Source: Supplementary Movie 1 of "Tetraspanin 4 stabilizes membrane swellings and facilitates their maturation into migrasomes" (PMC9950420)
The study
Migrasomes are organelles that form by local swelling of retraction fibers, the thin cylindrical membrane protrusions formed as a cell migrates over a substrate. They can reach several micrometres in diameter and need tetraspanin proteins. The authors use live-cell imaging and an artificial membrane-tube system to ask how tetraspanin 4 (TSPAN4) and membrane mechanics contribute to migrasome formation.

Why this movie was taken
It is part of the basic live-cell description of migrasome formation. Normal rat kidney (NRK) cells stably over-expressing TSPAN4-GFP were grown on fibronectin-coated glass and stained with the membrane dye FM4-64. Green is TSPAN4-GFP, red is FM4-64, and yellow is where the two overlap. Single panel, labelled "Merge"; confocal microscopy (100x oil objective), one frame every 4 min, with a printed clock running from 0 to 232 min. Scale bar 10 µm.

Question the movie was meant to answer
Where and when do migrasomes appear on the retraction fibers, and how do the TSPAN4-GFP and FM4-64 signals on them compare and change over time?

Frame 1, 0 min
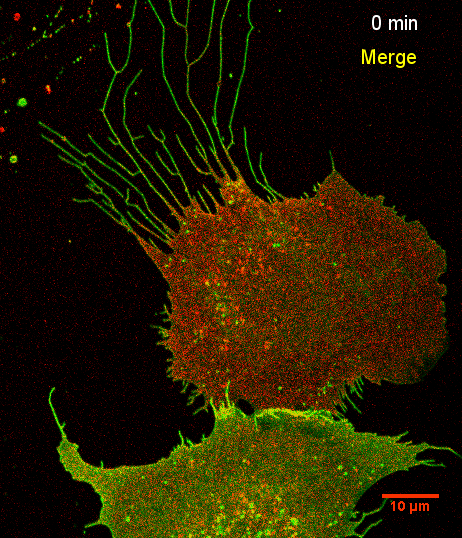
A migrating NRK cell pulls its rear forward while adhesions to fibronectin hold some of the membrane in place, drawing that membrane out into retraction fibers. Migrasomes form when short stretches of these fibers swell. In earlier work this required tetraspanins, four-pass membrane proteins that gather into cholesterol-rich microdomains. TSPAN4-GFP reports where the over-expressed tetraspanin sits, and FM4-64 reports membrane generally, so comparing them tests whether TSPAN4 becomes concentrated in a swelling or simply follows the extra membrane there.

The upper cell is already polarized, with a broad, fairly smooth lamella opposite a rear that tapers into many fibers, some more than 30 µm long and forked. This shape suggests it is moving away from them, though one frame cannot show motion. The fibers are thin and nearly uniform, without obvious large migrasomes, so they appear to be at an early stage. TSPAN4-GFP dominates over FM4-64 along most of them, whereas FM4-64 is relatively stronger over the cell body; TSPAN4 may already be enriched on the fibers. Puncta inside both cells are probably endosomes. The neighbour carries more TSPAN4-GFP and touches the first cell. Beyond the fibers, detached round vesicles and beaded trails are probably migrasomes and fiber remnants left by an earlier cell.

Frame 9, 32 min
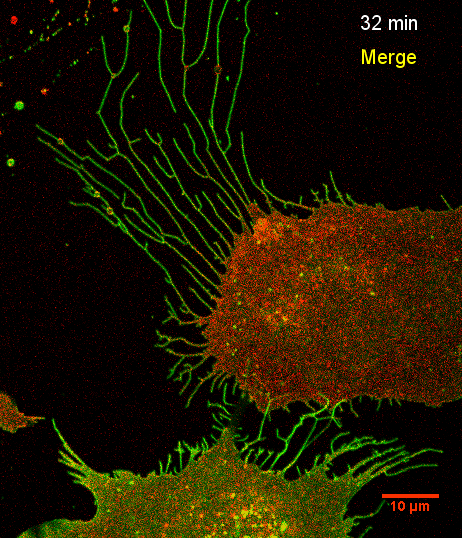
The upper cell has crawled forward: its leading edge left the field by about 16 min and its rear withdrew roughly 10 µm, confirming the direction inferred earlier. The distal branches and forks of its retraction fibers stayed nearly fixed, so the fibers lengthened mainly at the cell end, as expected if adhesions anchor the older membrane. One long fiber now has a gap, suggesting that it broke under tension.

Small migrasome-like swellings have become clear on these older segments, some at forks and others along unbranched stretches; a few were already faint at the start. Several look like hollow rings, as expected for a membrane around a lumen. FM4-64 is relatively more prominent on several rings than on adjacent fiber, most strongly on an unbranched one that appeared by about 12-24 min, so membrane may be swelling before TSPAN4 becomes strongly concentrated there.

The two cells have parted along most of their border, and the TSPAN4-rich neighbour's retreating edge has left many new fibers in the gap, without obvious large swellings yet. A dim strand, probably above the focal plane, still joins the neighbour's peak to the upper cell, so contact there may never have been lost.

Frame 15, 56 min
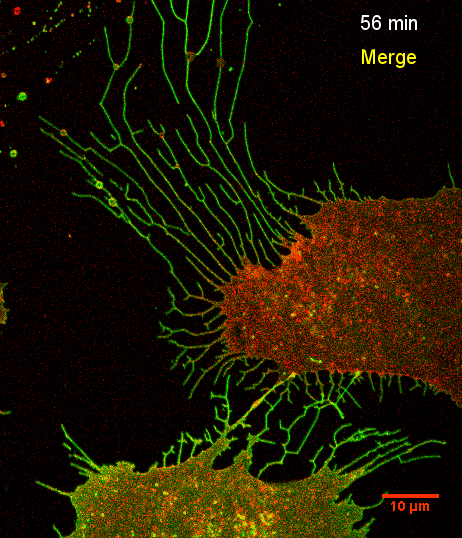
The upper cell keeps pulling its rear forward, but unevenly. The flank facing the longest fibers withdraws by roughly 10 µm, while the rear tip moves only a few micrometres. That flank is now scalloped, with membrane curving between the points where fibers attach, as expected if anchored fibers resist the pull. The fibers lengthen again at the cell end, and their branch pattern stays fixed.

On the older segments, migrasomes are diverging. Several of the earlier rings grow brighter and gain TSPAN4-GFP, while two farther out, including one at a fork, swell but stay FM4-64-rich. New small swellings, also FM4-64-rich, appear at a fork and on side branches. This fits membrane swelling first and TSPAN4 accumulating later, at a pace that differs between migrasomes.

The dim strand between the cells becomes a thick, bright process by 52 min, as the neighbour's peak extends along it to the upper cell's withdrawing lower edge. The neighbour is probably reinforcing a surviving contact rather than making a new one, though settling into focus may contribute. The process carries a bulge that is probably ordinary cell content rather than a migrasome.

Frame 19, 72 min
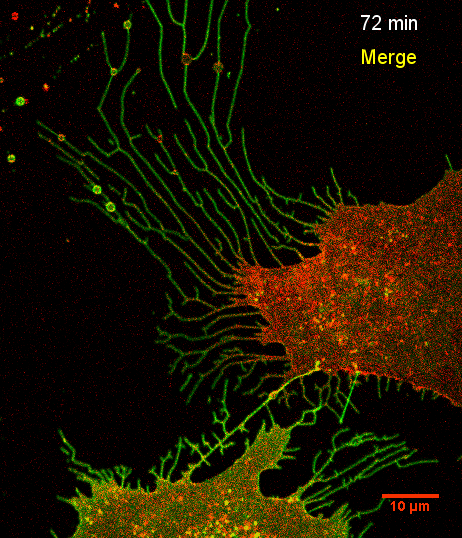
The upper cell's rear releases in a late burst. It moves little until about 64 min, then by 72 min the lower half pulls back up to about 10 µm, probably as adhesions let go and contraction takes over. Its short, branched fibers keep their outer ends fixed and gain long, nearly parallel segments at the cell end. These newest stretches carry relatively more FM4-64 than the older branched ends. On the first fibers released, FM4-64 has fallen by roughly a quarter to a third over about 50 min while TSPAN4-GFP hardly changed, so this shift with age reflects loss of general membrane signal, perhaps as fibers thin, and not yet clear TSPAN4 gain.

Migrasomes still form only on older fiber. The paired swellings on the outer fibers are now bright TSPAN4-GFP rings, and there TSPAN4-GFP rose some 20-30 min after FM4-64, supporting later recruitment. The outer fork swelling has gained TSPAN4-GFP only slightly. The two farther-out swellings enlarge but remain FM4-64-rich, so growth alone does not set the timing.

The neighbour advances a lobe into the gap while the base of its process narrows. The bulge shifts a few micrometres toward the upper cell, so this link is probably being stretched.

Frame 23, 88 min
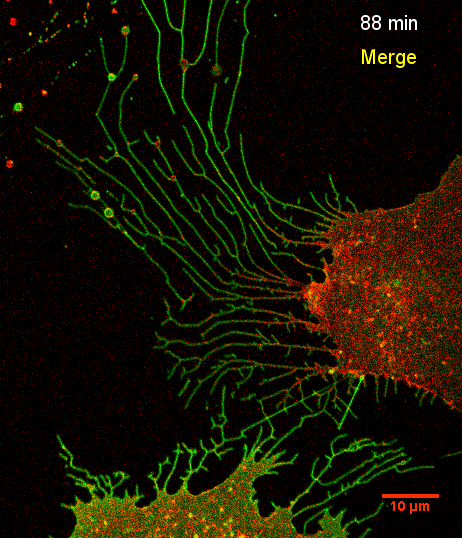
The upper cell's rear keeps releasing, now more steadily. After a pause until about 76 min, its tip withdraws roughly 10 µm and narrows to an FM4-64-rich knob held by many converging fibers, while the upper flank moves only a few micrometres. The newest fiber near the cell again looks FM4-64-rich, and segments drawn out earlier have shifted toward TSPAN4-GFP, mainly because their FM4-64 declines.

The link from the neighbour collapses by 76 min into a thin, straight, apparently taut tether. Its bulge disappears, supporting the idea that it was ordinary cell content, and the neighbour's lobe then withdraws into branched fibers.

Migrasomes change mainly in composition: the outer fork swelling gains about 40% in TSPAN4-GFP, almost all of it after 80 min. The fork swelling among the two late ones stays FM4-64-rich, and the balance in the unbranched one wavers without a clear trend. A detached vesicle instead loses about three quarters of its TSPAN4-GFP within one 4-min interval, between 80 and 84 min, while its FM4-64 rises by only about a quarter. It has probably ruptured, but the main change is loss of TSPAN4-GFP, which dye entry alone does not explain.

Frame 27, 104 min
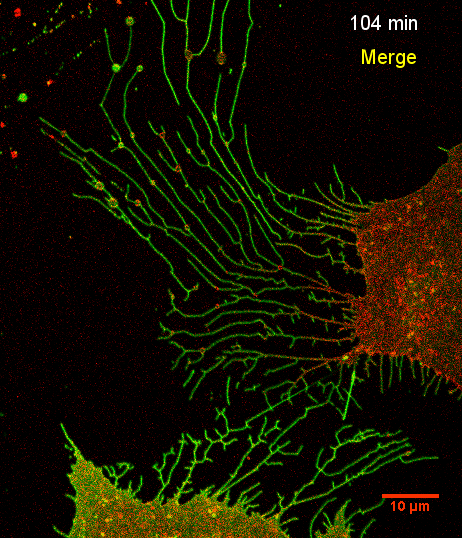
The upper cell finishes releasing its rear tip. The FM4-64-rich knob is resorbed by 92 min, and by 100 min most of the trailing edge is a smooth arc between fiber attachments, about 8 µm further in where the knob was. Contraction probably took up the slack once its adhesions let go. Its lower edge also draws out a row of short new fibers.

Migrasome formation meanwhile spreads cellward. From about 92 min, and more clearly by 100-104 min, many small swellings appear along middle segments that were nearly uniform, at a junction and on the lower branched fibers. Many look FM4-64-rich, again fitting swelling before TSPAN4 enrichment, and fiber age probably helps set the timing.

The paired outer migrasomes have passed their TSPAN4-GFP peak and lost roughly a fifth of it while FM4-64 holds or rises slightly, so they look relatively FM4-64-rich. In earlier bleaching experiments recruited TSPAN4 did not move back out of migrasomes (PMC10120322), so this loss is not simple reversal of recruitment. The late unbranched swelling looks FM4-64-rich at 92-104 min, but its balance wavers and focus could contribute.

The neighbour's lobe retracts by 96 min, leaving branched fibers, while its opposite flank spreads over its own old fibers.

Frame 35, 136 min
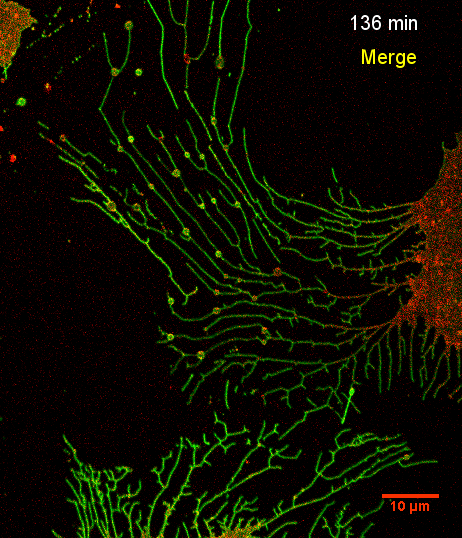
Migrasome maturation now follows migrasome formation toward the cell. Many small, FM4-64-rich swellings that appeared on middle segments around 100 min have enlarged into rings with clear TSPAN4-GFP, and swellings on the lower branched fibers have done the same. In most, TSPAN4-GFP rises about 8 min after FM4-64, strengthening the case for swelling first and tetraspanin enrichment later. The late unbranched outer swelling gains TSPAN4-GFP only now, about 100 min after it appeared, and one junction swelling grows but stays FM4-64-rich, so the delay varies widely.

Oldest fibers are failing. Gaps open along several, and by 136 min one TSPAN4-rich migrasome has lost its visible fiber and sits alone, probably still attached to the substrate. One of the outer pair shrinks. The outer fork migrasome loses about a quarter of its TSPAN4-GFP while FM4-64 stays level, and from about 128 min an outer branched fiber and its junction swelling lose about half. A nearby long fiber keeps its signal, so this is not general bleaching.

The upper cell's rear withdraws about 10 µm. Its lower corner lags as an FM4-64-rich taper until about 124 min, then is drawn in, while the lower-edge fibers lengthen. The neighbour retracts almost out of view, leaving dense TSPAN4-rich fibers, and another cell enters over the old trails from about 108 min.

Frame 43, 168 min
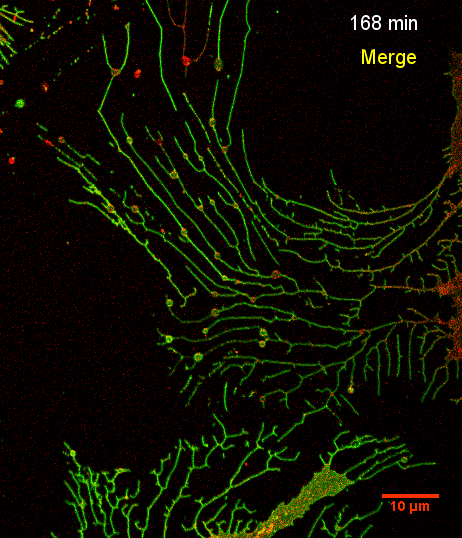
Release continues at the cell end while the oldest membrane deteriorates. The upper cell withdraws another 5-9 µm and has nearly left view. Some of its fibers straighten between their anchored side branches, as expected under tension. Stretches that were FM4-64-rich at 136 min are mostly TSPAN4-GFP-rich by 168 min, through both falling FM4-64 and rising TSPAN4-GFP.

Many middle migrasomes persist as rings, but several outer ones shrink or vanish. The isolated migrasome starts losing TSPAN4-GFP and gaining FM4-64 by 160 min, then loses most of the rest by 168 min and looks FM4-64-filled. The outer branched fiber had already lost more than half of its TSPAN4-GFP by about 150 min; only between 164 and 168 min does FM4-64 roughly double along it and in its junction migrasome together. One leak along a continuous lumen could let dye in there, but it cannot account for the earlier TSPAN4-GFP loss.

Between the two cells' fibers, a swelling on a straight TSPAN4-rich tether slides about 4 µm along it from 152 to 164 min. By 168 min the tether is gone and a compact vesicle rich in both markers lies at the other end, so the tether probably broke and recoiled.

The neighbour sends a lobe roughly 15-20 µm back over its own fibers after about 152 min. A swelling emerges on one of its older fibers, and the cell near the old trails retracts, leaving new fibers.

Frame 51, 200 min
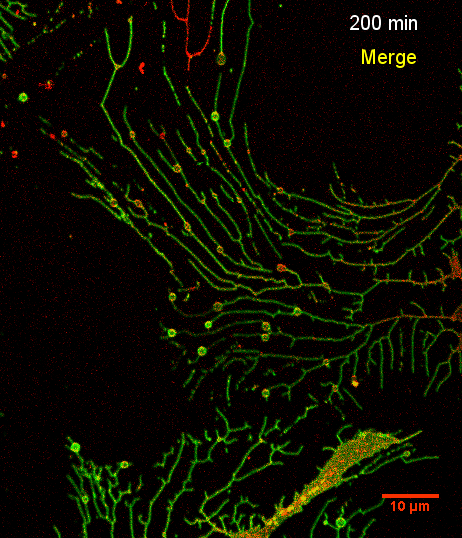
The migrasome wave now reaches fiber left behind late, while the upper cell withdraws almost completely from view. On one middle fiber, a swelling becomes a clear TSPAN4-GFP ring by 180 min, and a small FM4-64-rich swelling on a lower branch matures similarly by 200 min. Two nearby junctions carry younger, still FM4-64-rich rings. The neighbour's older fibers follow: several migrasomes enlarge and become TSPAN4-rich, so delayed swelling is not peculiar to one cell. Meanwhile several small middle swellings flatten back into fiber, suggesting that not all stabilize; the large FM4-64-rich junction migrasome persists without converting.

The outer branched fiber becomes strongly FM4-64-rich throughout by 172 min and stays so, with almost no TSPAN4-GFP left, as its junction swelling collapses. This supports a shared breach that let dye in along one lumen; the swelling had been shrinking for over an hour beforehand, so lost tension or contents probably came before the dye. Another old fiber breaks into short pieces.

The neighbour's lobe retracts until about 180 min, then advances roughly 10 µm beyond its 168 min position, spreading over its own fibers.

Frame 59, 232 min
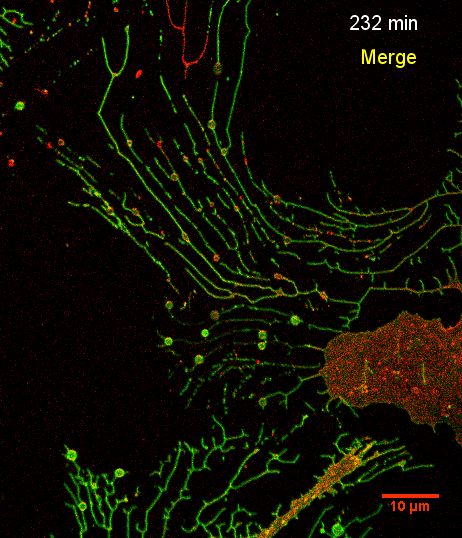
The upper cell, or possibly another cell entering along the same path, reverses and spreads back over the retraction fibers. Its balance of TSPAN4-GFP to FM4-64 matches the upper cell and not the TSPAN4-rich neighbour. A lamella enters from about 204 min, pushes a tapered front along the main fiber to its branch point by 216 min, then broadens more slowly, about 24 µm in all. Old fibers and their adhesions probably serve as tracks. Two TSPAN4-GFP-rich fiber segments stay visible under the cell, but most side branches are lost from view. A small junction migrasome and a bright vesicle also disappear as the edge reaches them at about 228-232 min; they may be covered, reabsorbed or engulfed.

Outside the lamella, migrasomes diverge further. Several lower ones remain TSPAN4-GFP-rich rings, and one enlarges and brightens. The FM4-64-rich junction migrasome shrinks without converting, so swelling does not guarantee tetraspanin enrichment. Several middle fibers fragment, and the lower fan breaks into short pieces.

The neighbour's lobe withdraws and narrows, its tip splitting into several nearly parallel fibers by 232 min, without clear new swellings yet. This again fits a lag between fiber formation and migrasome growth.

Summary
A migrating NRK cell leaves retraction fibers because adhesions hold membrane in place while its rear withdraws. The upper cell pulled away in uneven steps, with a burst at 64–72 min, and had nearly left view by 200 min. Its older fibers kept their outer ends fixed and lengthened mainly at the cell end. Fresh fiber was relatively FM4-64-rich; on fiber released at 64–112 min, FM4-64 then fell by a third to a half within about an hour while TSPAN4-GFP rose by 15–30%, so the shift with age has two parts.

Small migrasomes were clear on the oldest segments by 32 min, then on middle and lower fibers from 92–104 min, and on late-made fiber and the neighbour's fibers by 200 min. Many began FM4-64-rich and became TSPAN4-GFP rings, mostly within tens of minutes. Others flattened, shrank or never converted. A detached vesicle (80–84 min), an isolated migrasome and a branched fiber (both 164–168 min) probably leaked.

One fiber broke by 32 min and many from about 136 min, yet several TSPAN4-rich migrasomes persisted at 232 min. From 204 min a cell, probably the same one, spread back over the fibers.

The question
The movie answers much of this. Where and when is clear: migrasomes swell at junctions, tips and along unbranched fiber, first on older segments and later toward the cell (32, 56, 104, 168 and 200 min). In 19 of 23 followed, FM4-64 reached half of its rise before TSPAN4-GFP did, typically by about 12 min and by 20–30 min in some outer ones. This fits membrane swelling before tetraspanin enrichment, and agrees with the two-step sequence described in other work, tension-driven bulging and then stabilization by tetraspanin (PMC11900186).

The comparison has limits. Fibers already carry TSPAN4-GFP, focus shifts, the 4-min interval is close to the lag, and some migrasomes lost TSPAN4-GFP or never converted. The order suggests that TSPAN4 follows swelling and perhaps stabilizes it, but this movie does not test cause. In the companion recordings of MGC803 cells, fibers of wild-type cells keep many rings and beads for hours, while those of TSPAN4-knockout cells keep few, which points the same way; each is a single field.

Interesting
First, a branched fiber lost more than half of its TSPAN4-GFP between about 128 and 150 min, and only at 164–172 min did FM4-64 rise about threefold along it and its junction migrasome collapse. A breach may have let dye into a shared lumen; I am moderately confident, but the earlier TSPAN4-GFP loss needs another cause. An isolated migrasome with no visible connection changed in the same interval, so a common disturbance is possible. A lumenal fluorescent protein and an extracellular dye, imaged every few seconds, or a laser cut, would test this.

Second, several migrasomes stayed bright at 232 min while nearby fibers faded or fragmented. TSPAN4-rich membrane may resist breakage, or migrasomes may draw membrane from fibers. The persistence is clear, its cause is not. Photobleaching migrasomes and fibers separately, and comparing cells with less TSPAN4, would help.

Third, the returning lamella followed a main fiber at 212–216 min, and a migrasome and a vesicle vanished at its edge by 232 min. Old fibers may guide cells, which may then take up the remnants. I am unsure, since covering or chance could explain both. Differently labelled cells on fiber-bearing and fiber-cleared fibronectin, imaged in three dimensions, would distinguish these.

